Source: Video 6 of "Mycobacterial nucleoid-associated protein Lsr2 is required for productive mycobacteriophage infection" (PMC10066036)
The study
The authors use live-cell fluorescence microscopy to follow phage infection of Mycobacterium smegmatis in single cells and in populations, comparing wild-type bacteria with a strain lacking lsr2, which encodes a nucleoid-associated (DNA-organizing) protein.

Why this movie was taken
It is the population-level comparison. Left panel: wild type; right panel: Δlsr2. Each strain was mixed with "seeder" cells previously exposed to the Fionnbharth-mCherry reporter phage and washed, at 1 seeder per 1,000 uninfected cells, then spotted at high density on opposite sides of the same 2% agarose 7H9 pad. Red is mCherry, encoded by the phage and made inside a host cell when phage genes are expressed; cells without reporter expression are not labelled. Widefield imaging, 20x objective, one frame every 12 min; the printed clock appears to be hours:minutes, and usable frames run from 13:36 to 31:12. Related still images give fields of 665 µm per panel; no scale bar is visible.

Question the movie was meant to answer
Where and when does the phage reporter signal appear in each population, and how does it change over time with and without host lsr2?

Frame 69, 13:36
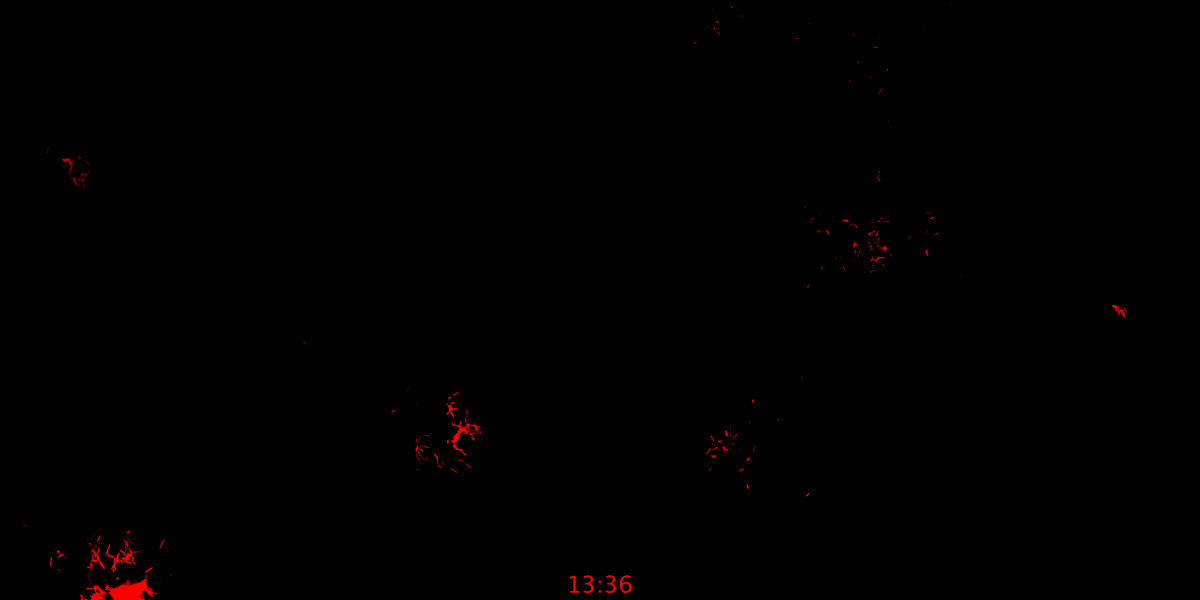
This is a lawn of *Mycobacterium smegmatis*, mostly uninfected and therefore dark, seeded with rare cells carrying Fionnbharth-mCherry. Normally the phage binds a rod and injects its DNA, and host machinery then transcribes and translates the phage genes, replicates the genome and assembles virions. Lysis frees progeny that diffuse to neighbours, so each seeder can start a local, expanding infection. mCherry reports phage gene expression inside a host, not free virions or lysis itself. Lsr2 is known from other work to bridge DNA, bind AT-rich sequence and silence genes [PMC8125055]. Losing it could relieve repression of phage DNA or remove something the phage needs, so this comparison asks which effect dominates spread.

By 13:36 both strains have already passed phage from cell to cell. In each, lone expressers lit by about five hours, went dark, and about two hours later a group lit in the same place, as expected if one lysing cell infects its neighbours. Δlsr2 had more expressing cells at first, but wild type has since overtaken it and now carries about twice the total signal. Wild type holds three main clusters, one with reporter-filled cells so dense that they merge, fringed by individual bright rods. The Δlsr2 foci are mostly dimmer and looser, with separate expressing cells scattered around them, plus one compact bright group. Smaller bursts or weaker expression per infection would fit, though chance seeder placement and infection age could still contribute.

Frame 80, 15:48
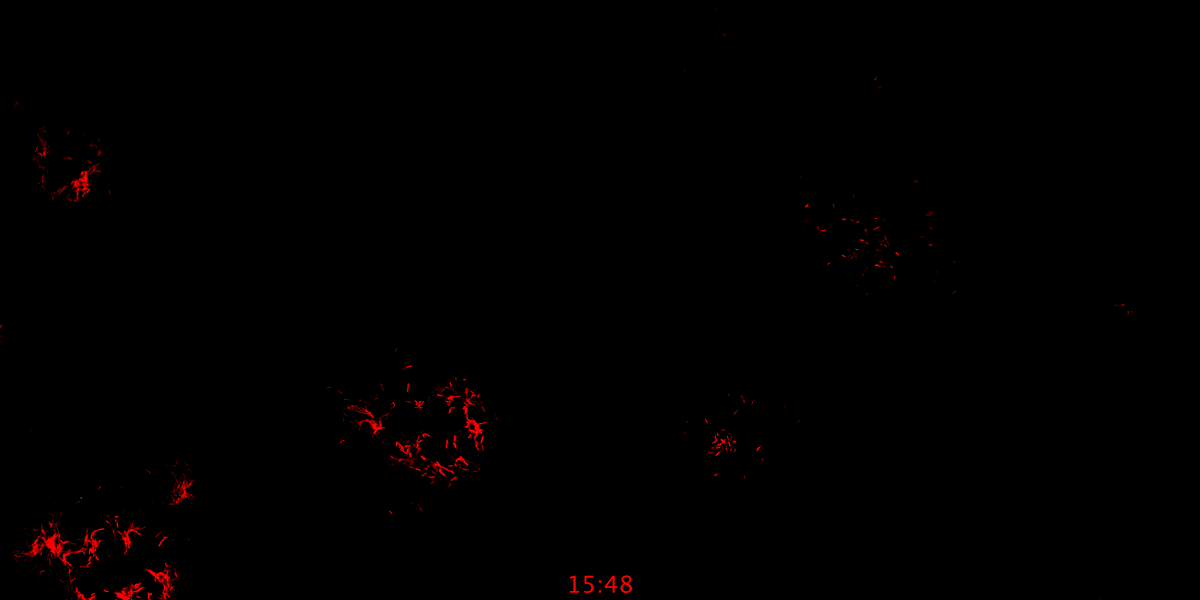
Wild-type infection is now spreading outward as successive rounds of infection. Around each wild-type focus, previously dark neighbours switch on phage genes, while older reporter-filled cells inside go dark, so the foci open into rings. The densest mass holds until about 15:00 and then breaks up. Lysis probably empties these cells of mCherry and frees virions for the next rim; bleaching alone would not explain new cells brightening alongside. Near that focus, a satellite group appears at about 14:48 and brightens over the next hour. It lights where a lone expresser had shone from about 8:30 until it vanished near 12:36, so one probable burst seems to have infected many neighbours, which switch on phage genes nearly together about two hours later.

Δlsr2 hosts also pass phage on, but with far smaller gains. The upper focus gathers new expressers until about 14:48 and then loses cells faster than it adds them. The lower focus is still filling: its core thickens and a few outlying cells switch on around it. The compact bright group breaks up by 15:00 into a few dim rods, so that probable burst recruits few successors. Turnover without a thickening rim suggests less transmission per infection, through lower burst size, slower replication or fewer successful infections. This weakens seeder placement as the sole explanation.

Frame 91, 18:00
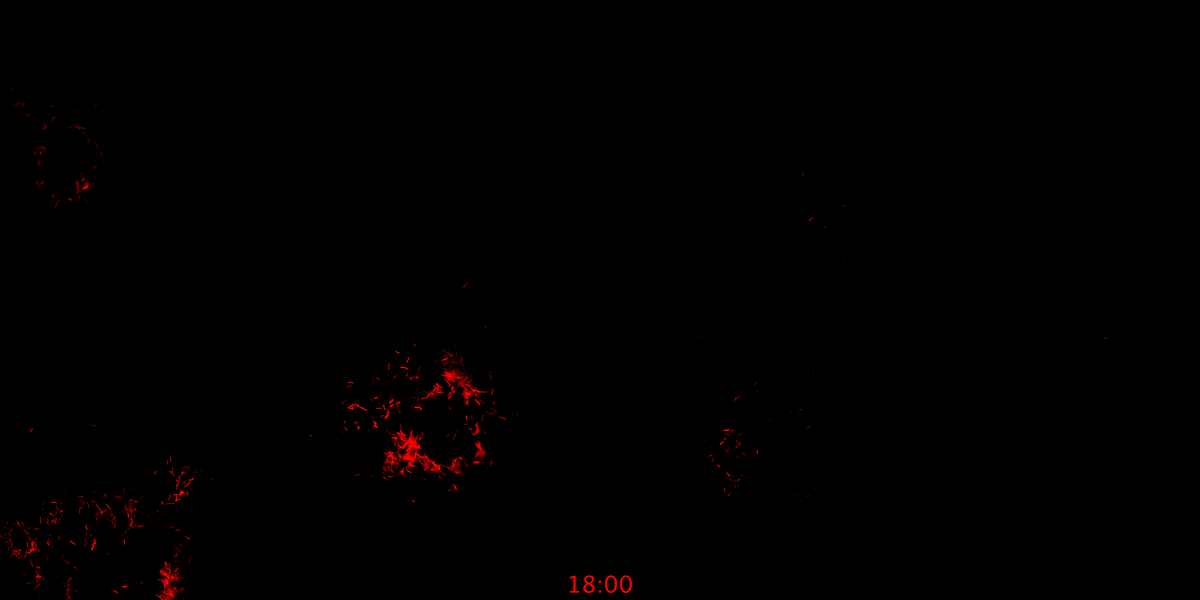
Wild-type infection keeps going through local, out-of-step rounds rather than one even front. In the central focus, a patch of rim cells starts phage expression together at about 16:12 and brightens into a dense cluster by 18:00, and a second patch follows on the opposite side from about 17:12. Each probably reflects a nearby burst infecting many neighbours at once. The satellite group that appeared at 14:48 peaks near 16:48, then loses cells; isolated rods typically stay bright for about two to three hours before probable lysis. Spread is uneven: the central ring widens only slightly, and the other two main foci dim overall, apart from one bright patch. Fewer available hosts, or slowing host metabolism in the crowded lawn, might limit new rounds.

Δlsr2 infection makes one more thin round before it wanes. As the upper focus goes almost dark by 17:36, cells around the lower focus switch on, its objects rise from about 30 to nearly 50, and their spread around the core widens from roughly 50 to 80 µm, a sparse, broken ring. Single rods also light beyond the former compact group. Yet total expression falls, because the new cells are scattered and dim while the core thins. So Δlsr2 hosts do transmit phage, but each round seems to yield fewer or weaker infections than the last. Isolated Δlsr2 rods stay bright about as long as wild-type ones, so most infections do not seem to linger unlysed, although fading alone cannot prove lysis.

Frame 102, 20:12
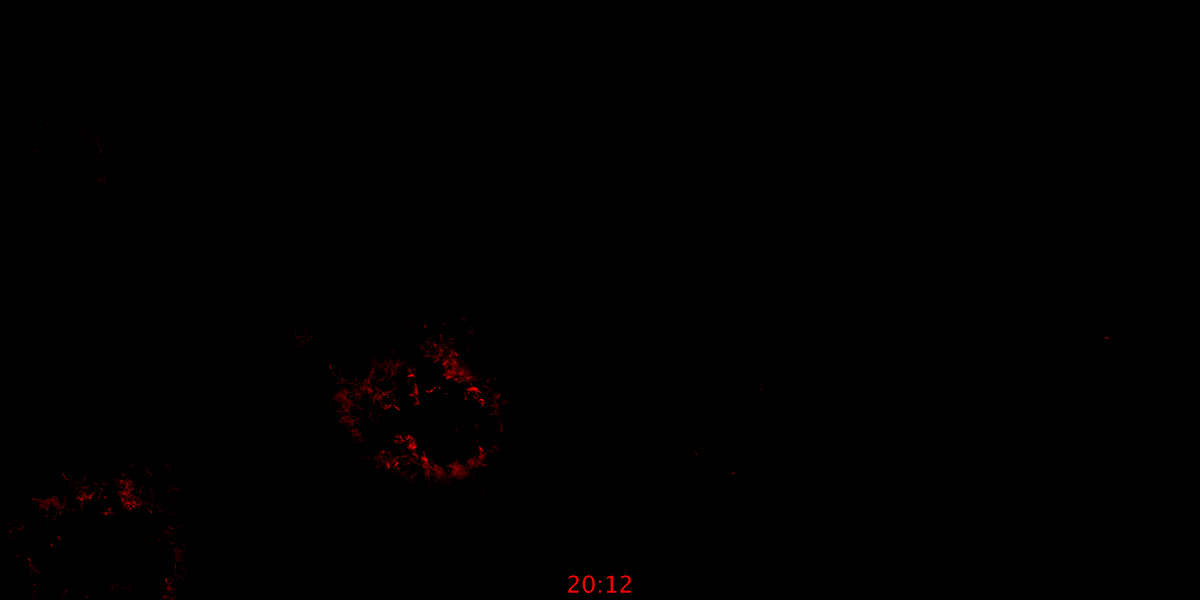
Wild-type infection starts a new round, and the order of events supports burst followed by infection. On the outer flank of the central ring, scattered bright rods mostly vanish by 18:48. From about then, a crowded band of dim cells switches on phage genes there and slightly beyond, thickening through 20:12. Similar cohorts appear along the opposite rim and outside the older dense patches, which fade meanwhile. Probably each lysing cell infects many packed neighbours at once. Their dimness may mean early expression, or weaker synthesis in a crowded, slowing lawn. A faint new satellite also lights ahead of the front from about 18:36, where a lone expresser vanished near 15:30, so a single probable burst again founds a group, about three hours later. The corner focus likewise loses its inner cells and gains rim patches, while the upper focus is nearly dark, its infections ended or too dim to detect.

In Δlsr2, the lower focus loses its scattered ring as well as its core and is almost dark by 19:48, with no replacement cohort visible. Because wild-type expression dims over the same hours, a lawn-wide slowdown may contribute, and weak Δlsr2 infections could fall below detection. One rod near the former compact group, lit since about 16:36, keeps mCherry throughout, perhaps a stalled or slow infection that has not lysed.

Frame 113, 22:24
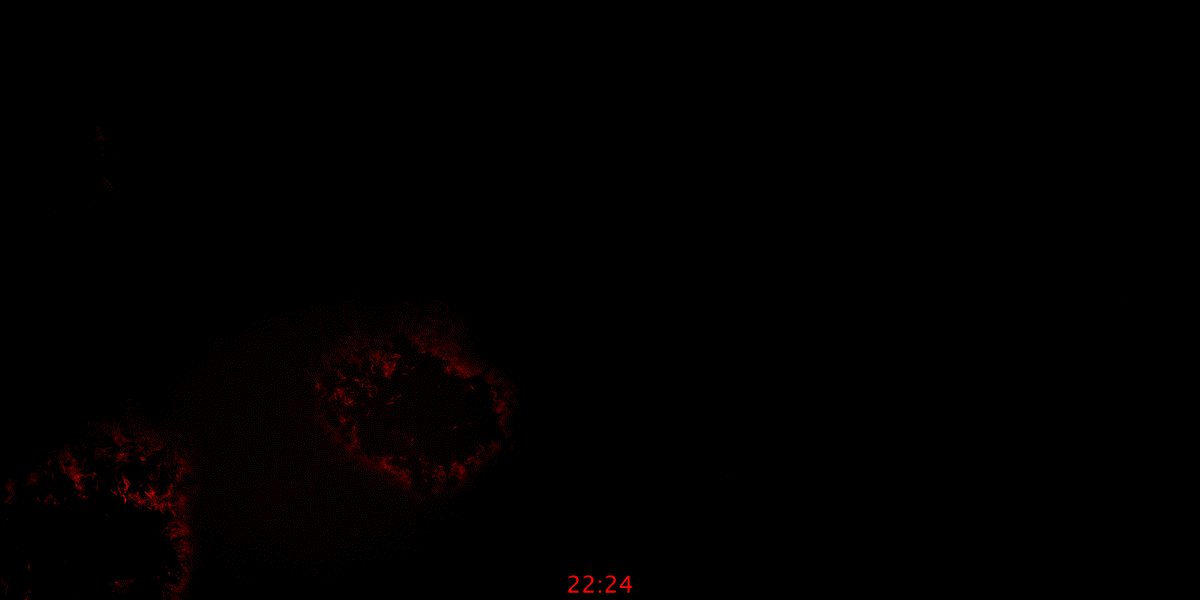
Wild-type infection keeps advancing as a rim that leaves spent hosts behind, but slowly and with weaker expression. In the central ring, the bright inner rods disappear one by one, mostly by 21:36, while a crowded, dimmer band of cells fills in along the outer edge. Resolved rods are now roughly half as bright as at 18:00, and the upper rim has moved only about 30 µm since then. Crowding that limits oxygen or nutrients could slow both host synthesis and mCherry maturation. The corner focus recovers sooner: weakly expressing cells outside its older patches brighten from 20:36, and from about 21:36 a dark pocket opens among them, probably as early-infected cells lyse. The satellite fades by 21:36 without founding a ring, so not every early infection takes hold. The upper focus relights faintly at its edge by 22:00, so some infection persisted there.

A weak haze appears between the two foci from 22:00. It might be mCherry released by lysis, weak early expression across many cells, or blur from a thickening lawn; no individual rods resolve there.

In Δlsr2, nearly all expressers are dark by 21:12 without visible successors; one barely detectable speck persists within the lower focus. The isolated persistent cell vanishes by 20:36, so if it was stalled, it did not stay so; late lysis is plausible. With wild-type rods this dim, equally weakened Δlsr2 infections might not show at all.

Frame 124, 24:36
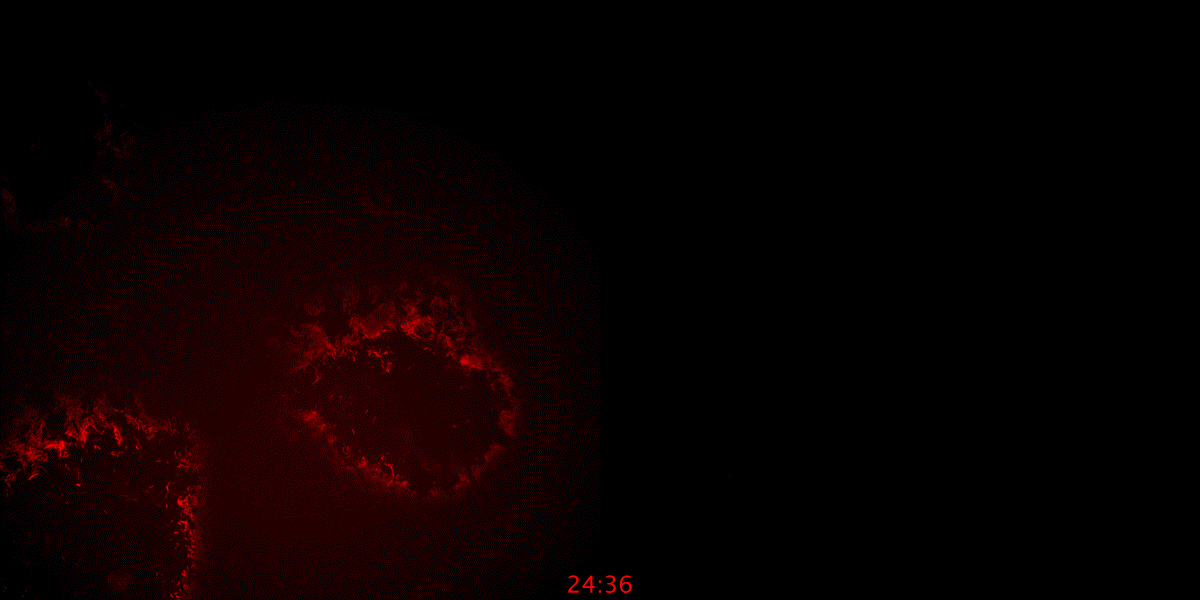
Wild-type infection regains pace and keeps recruiting hosts at its margins. From about 23:36, cells outside the upper rim of the central ring switch on phage genes and brighten into a thick, ragged band; that rim moves about 30 µm in this interval. On its left flank, older bright rods drop out one by one, leaving a thin rim and a few persistent expressers, while the right edge advances only about 12 µm. The corner focus repeats this, with a brightening outer edge and a core emptying by probable lysis. The upper focus now shows arcs of expression around a broad dark area, so infection evidently survived there while almost undetectable.

The haze brightens steadily across the wild-type lawn, without resolvable rods. It forms a smooth dome that widens evenly as it brightens, unlike a travelling infection front. Inside the central clearing it is no weaker than that dome predicts, so intact lawn need not be its only source; thickening lawn, released mCherry or out-of-focus light could all add to it. It may also exaggerate rim brightness slightly.

Δlsr2 stays dark except for one persistent faint speck in the old lower focus, so no new round is detectable. The upper wild-type focus relit after looking almost dark, which warns that very weak infections can go unseen.

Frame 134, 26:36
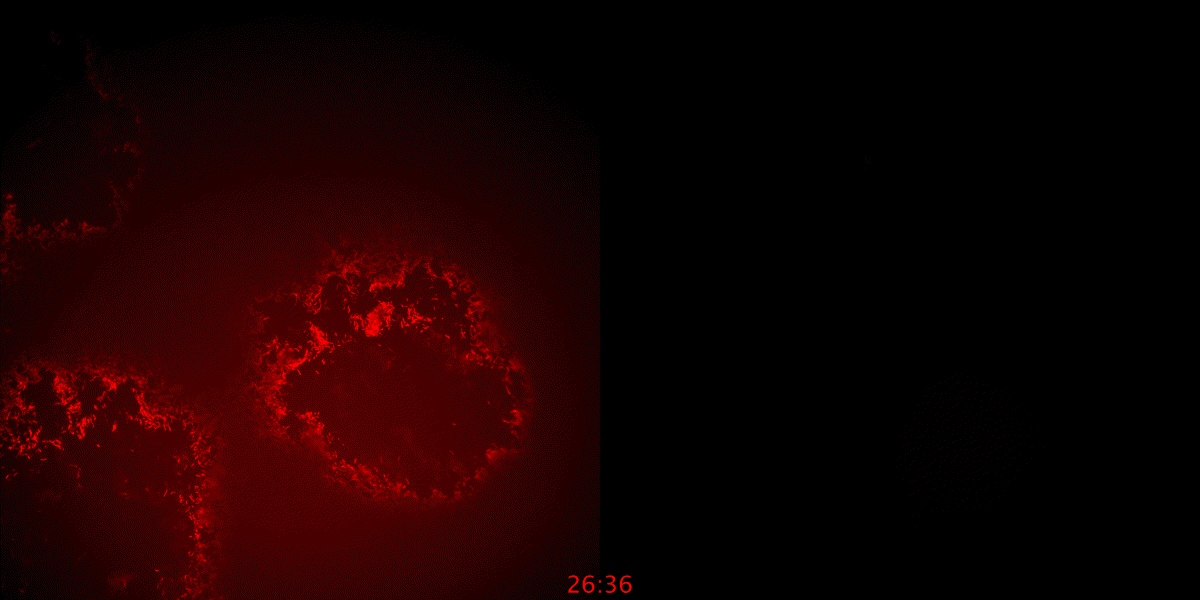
Wild-type infection now advances as many small bursts that merge, which gives the front its scalloped shape. Along the central ring's upper rim, dark pockets open between older bright patches and new arcs of expressing cells farther out. Each pocket probably marks hosts that lysed and infected the cells around them. The older patches brighten and outlast cells farther out, so infections there may be later or slower to lyse. On the left flank, dark hosts turn on phage genes from about 25:36 and form a thick band by 26:36, while the last inner rods disappear. The corner focus opens similar pockets, and the upper focus regains its outline.

The haze is strong inside the ring's clearing but weaker in the corner clearing, so no single source explains it easily; intact lawn, released mCherry and out-of-focus light could each contribute.

In Δlsr2, a barely detectable rounded glow appears by 26:36. It has no rods and the same smooth shape as the wild-type haze, so it is more likely rising background than infection. Separately, a discrete faint spot lights above the old upper focus from about 26:00. That is probably weak phage expression, which means infection may have persisted below detection.

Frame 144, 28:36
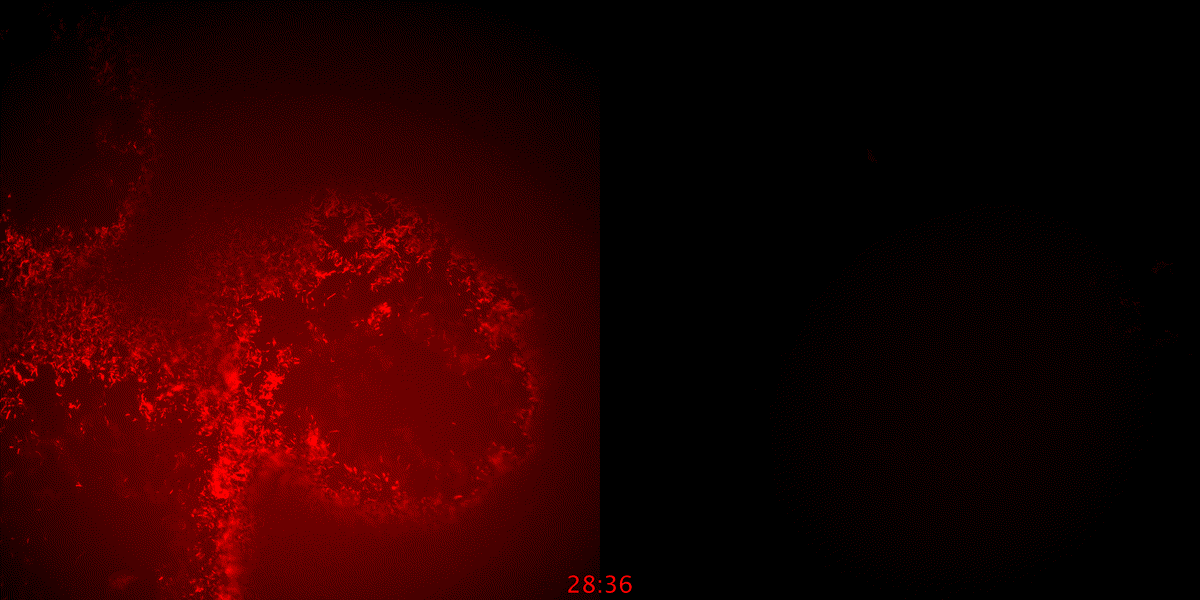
Wild-type infection is now joining its separate foci, as fronts from different seeders recruit the last hosts between them. From about 27:36, dark cells in the gap between the corner focus and central ring switch on phage genes from both sides, and by 28:36 they form one dense, bright seam. These hosts probably receive phage from two directions, though thicker packing could also brighten them. Weaker expressers likewise fill the strip toward the upper focus from about 27:12. Above the central ring, new arcs form farther out as older patches break up, while its right edge still barely moves.

In Δlsr2, the smooth glow broadens without rods, as expected of background. Because it arises with little infection, some wild-type haze may also be lawn background. Real, weak expression does return, however. From about 27:12 faint spots appear near the right edge, and by 27:36–28:00 several form part of a ring, roughly 20 µm in radius, around the place where the compact bright group had been; others light farther out. A ring centred on an old focus suggests that infection there persisted unseen and is spreading again, rather than arriving from outside the field. The spot near the upper focus also brightens slightly.

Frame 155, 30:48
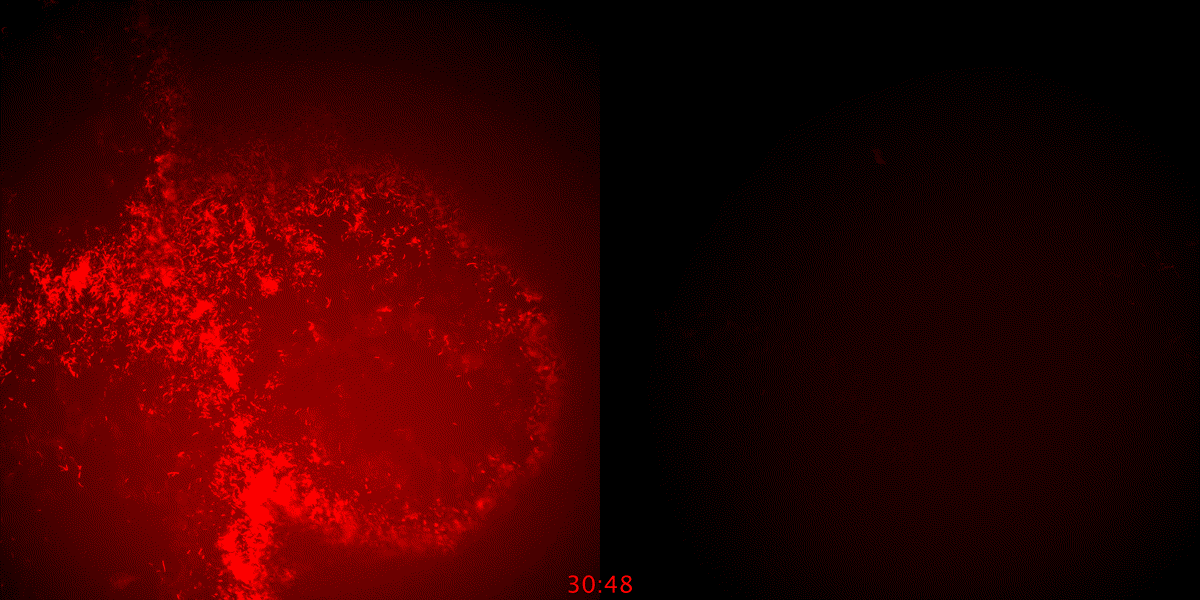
Wild-type infection has now closed most of the gap between its foci. From about 29:24, the dark wedge of lawn where the three foci face each other fills with expressing rods, and by 30:48 a continuous belt joins them. The central ring also widens where it had stalled: its right and lower edges move outward by roughly 25–35 µm, so those hosts were late to be infected, not resistant. Part of the older seam thins as cells go dark, probably by lysis, while the mass at its lower end brightens beyond resolvable rods, perhaps where phage from both foci reach a thick layer of hosts. Isolated rods light up inside the corner clearing, likely survivors infected late.

Haze is now strong inside the cleared ring, so intact lawn alone cannot explain it.

In Δlsr2, the smooth glow widens evenly, consistent with background, but discrete expression spreads too. The right-edge cells grow more distinct, and the first spots around the old compact group fade while others hold farther out. From about 29:24 a second band of faint rods emerges between the old upper and lower foci, and gains cells through 30:48. These rods are far dimmer and sparser than wild-type expressers, so transmission looks weak rather than absent. The rising background may help some of them clear detection.

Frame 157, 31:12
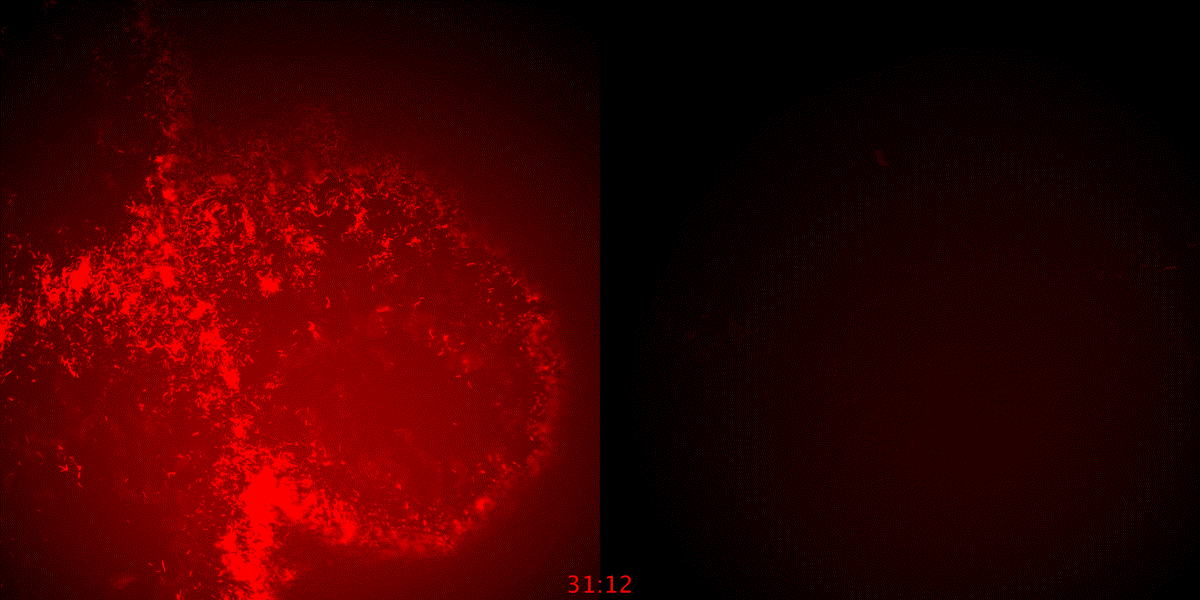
Wild-type infection is still active when the record ends, but 24 minutes is short against the two to three hours each infected cell stays bright, so most expressers simply persist. The clearest gain is just outside the central ring's upper rim, where faint, crowded rods become slightly brighter and easier to resolve, probably hosts early in phage expression. Cells along the belt toward the upper focus also brighten a little, while the seam and the dense mass below it hold. No new clearing opens.

In Δlsr2, the upper spot and right-edge cells remain, and rods in the newer band between the old foci become a little more distinct. They are still sparse and dim.

Across the movie, Δlsr2 hosts express phage genes and infect neighbours for several rounds, yet infection dwindles and then resumes only weakly, while the wild-type foci grow and merge. That argues that Lsr2 supports productive spread more than it restrains it, without being strictly required. Lsr2 might help phage DNA replicate, but lower burst size or poorer adsorption would also fit; lsr2 loss is known to alter surface lipids [PMC8125055]. Slow growth is less obvious, since planktonic growth is normal under optimal conditions [PMC8125055], though this crowded lawn may differ. This reporter cannot distinguish these, and one field per strain leaves seeding differences possible.

